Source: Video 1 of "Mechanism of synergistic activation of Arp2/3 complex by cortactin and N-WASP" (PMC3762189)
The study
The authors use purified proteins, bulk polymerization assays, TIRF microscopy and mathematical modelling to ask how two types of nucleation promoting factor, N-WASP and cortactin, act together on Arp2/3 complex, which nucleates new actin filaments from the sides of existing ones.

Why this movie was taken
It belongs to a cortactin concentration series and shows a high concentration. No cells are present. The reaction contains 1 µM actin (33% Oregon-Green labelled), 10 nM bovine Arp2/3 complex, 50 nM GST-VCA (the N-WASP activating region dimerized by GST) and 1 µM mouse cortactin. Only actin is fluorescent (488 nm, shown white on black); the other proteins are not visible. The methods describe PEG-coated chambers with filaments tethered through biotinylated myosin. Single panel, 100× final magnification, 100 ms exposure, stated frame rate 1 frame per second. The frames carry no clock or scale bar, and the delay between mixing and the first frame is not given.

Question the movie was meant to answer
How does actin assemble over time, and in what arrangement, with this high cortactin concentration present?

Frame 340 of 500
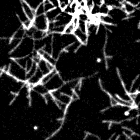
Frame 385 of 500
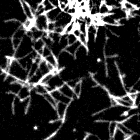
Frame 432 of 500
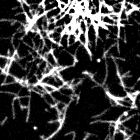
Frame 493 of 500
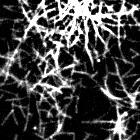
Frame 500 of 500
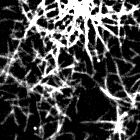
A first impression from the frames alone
Two actin strands meet at their ends and appear to zip into one thick, advancing spike, with no dedicated bundler added. Frames: two strands hanging from the upper network converge at a shared apex (about 302-344) and brighten. Between about 387 and 500 the joined part becomes a long, thick, tapering spike whose tip keeps advancing, while the other strand seems to join progressively nearer the base. Neighbouring strands become similarly thick and roughly parallel, so this edge looks more like a fringe of spikes than a tree. Known: Arp2/3 complex makes branches, not bundles; fascin-type bundlers can turn branched networks into spikes in other reconstitutions. Inference: barbed ends growing away from a dense centre are roughly parallel, so weak links (cortactin, dimeric VCA, myosin tethers) or crowding agents in the buffer could zip them. Simple overlap in a saturated display remains possible.

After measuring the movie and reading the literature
Merging actin strands form a spike, without zipping
At one site in one movie, two bundles of actin filaments meet and continue as one growing spike, but their meeting point stays put instead of zipping back; the cause was not tested, and the thickener in the buffer is the likeliest reason the filaments stick together.

Tests that would name the cause, runs without methylcellulose or without cortactin, cannot be made from these files. What follows rests on one merging site in one movie.

Actin filaments here branch outward from a dense centre. The first reader saw two hanging strands meet and apparently zip into a thick spike. Half of that holds.

What is seen. Between frames 302 and 344 a diagonal and a vertical strand converge and brighten. From about frame 345 a single spike leaves their apex. At frame 375 the arms point about -7 and +35 degrees from vertical and the spike +21. No second strand leaves the apex in 7 of 7 samples at frames 360-420, though a faint ridge shows close to it at 430-440. Simple crossing is unlikely. The shaft carries several times an isolated filament's signal even though clipped: a bundle, of unknown filament number.

What is not seen. Zipping should move the join toward the base. From frame 370, 26 of 26 samples lie at or tipward of the starting row, and the arms stay 8-9 px apart just above it; the one backward step is 2 px at 360-365. A similar, noisier detector catches the visibly opening and closing fork in Video 5. The spike tip advances 0.12-0.14 px per frame, against 0.205 for an isolated filament measured somewhat earlier. That is the order of filament growth but slower, and I did not test why. Brightness fronts move tipward too, suggesting, as inference, that later filaments grow along the first.

Why they might stick. The buffer contains 0.5% methylcellulose, known to bundle actin from about 0.2%, though for a more viscous grade and more actin. Reconstitutions with N-WASP and Arp2/3 but no cross-linker showed bundles, attributed to methylcellulose and magnesium. Within this paper one fork in Video 5, at 2 nM cortactin and without a stated GST dimer, repeatedly pairs and parts. High cortactin is therefore not required for pairing. The zero-cortactin still in Figure 2C also seems to contain a thick knot (by eye). Cortactin may still strengthen bundling, directly or through denser branching.

In print. The passages searched do not mention bundling, and Figure 2C stops before the spike. Arp2/3 asters turning into bundles are known with fascin, and bundles without cross-linkers in crowded buffer are known. This looks like an ordinary assay effect, useful mainly as a caution that late branch counts in methylcellulose may be confounded by merged filaments.

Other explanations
1. Cortactin (1 µM) cross-links filaments: about 15% as main cause, more as contributor. For: the strongest bundles among the opened movies are here, and this is the only 1 µM movie. Against: pairing occurs in Video 5 at 2 nM (one fork), and a thick knot appears in the 0 nM still of Figure 2C at 350 s (by eye). More branches at high cortactin (Figure 2D) could by crowding alone give more bundles. Not tested.
2. Magnesium (1 mM) acting with methylcellulose: about 10% as the larger part; PMC3281059 reports it. Not tested.
3. Dimeric GST-VCA bridging: about 3%. Video 5 is labelled VCA, not GST-VCA, and still pairs.
4. Surface myosin as the link: about 5%; as the anchor that keeps the merge point still, likely. That would also explain absence of zipping without telling against attraction. Same tethering described for all chambers. Not tested.
5. Pure overlap in a clipped display: about 5%. Against: one strand leaves in an intermediate direction, no second exit in 7 of 7 samples. For: faint second ridge at 430-440, which could be a later neighbour.
6. True backward zipping during 370-500: below 5%. A brief sideways capture did happen at about 276-280.

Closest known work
Nearest: PMC3281059 (opened, passages): an N-WASP/Arp2/3 reconstitution in which bundles were prevalent without any specific cross-linker, attributed to methylcellulose depletion and magnesium. Same kind of effect; differs in nanofibres and beads, profilin and capping protein, and no cortactin. What is left as new here: only one example, with cortactin present, of two bundles meeting and continuing with a near-fixed merge point.
PMC2443286 (opened, passages): methylcellulose alone bundles F-actin from 0.2%; same agent, but entangled actin without branches.
PMC2538570 (opened, passages): Arp2/3 asters become stars of bundles when peripheral filaments bend and associate; same geometry, but held by fascin.
PMC11102864 and PMC10613254 (abstracts only): cortactin at branch junctions, no bundling in the abstract text returned. Older reports that cortactin cross-links or bundles F-actin are recalled from memory, a lead only; my searches did not return them.

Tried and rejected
Counting filaments by whole-filament steps: rejected because of clipping, blur and rolling-ball subtraction. Hole-area tracking at thresholds 80 and 130: no stable hole before frame 370 and intermittent after, replaced by a two-ridge merge-row detector. A first merge-row version skipped unresolved rows and gave scattered values up to y49; discarded. First Video 5 fork detector locked onto a neighbouring filament; discarded; the corrected one is noisy. An intensity series on the isolated filament was mis-sited in early frames and not used. Arm angles after frame 400 are contaminated by new neighbours. Fixed-spot check at (99,70) missed the spot, which lies at (99,60); only two spots were used.
Could not be run: no methylcellulose-free, cortactin-free or myosin-free movie; no unsaturated raw data.

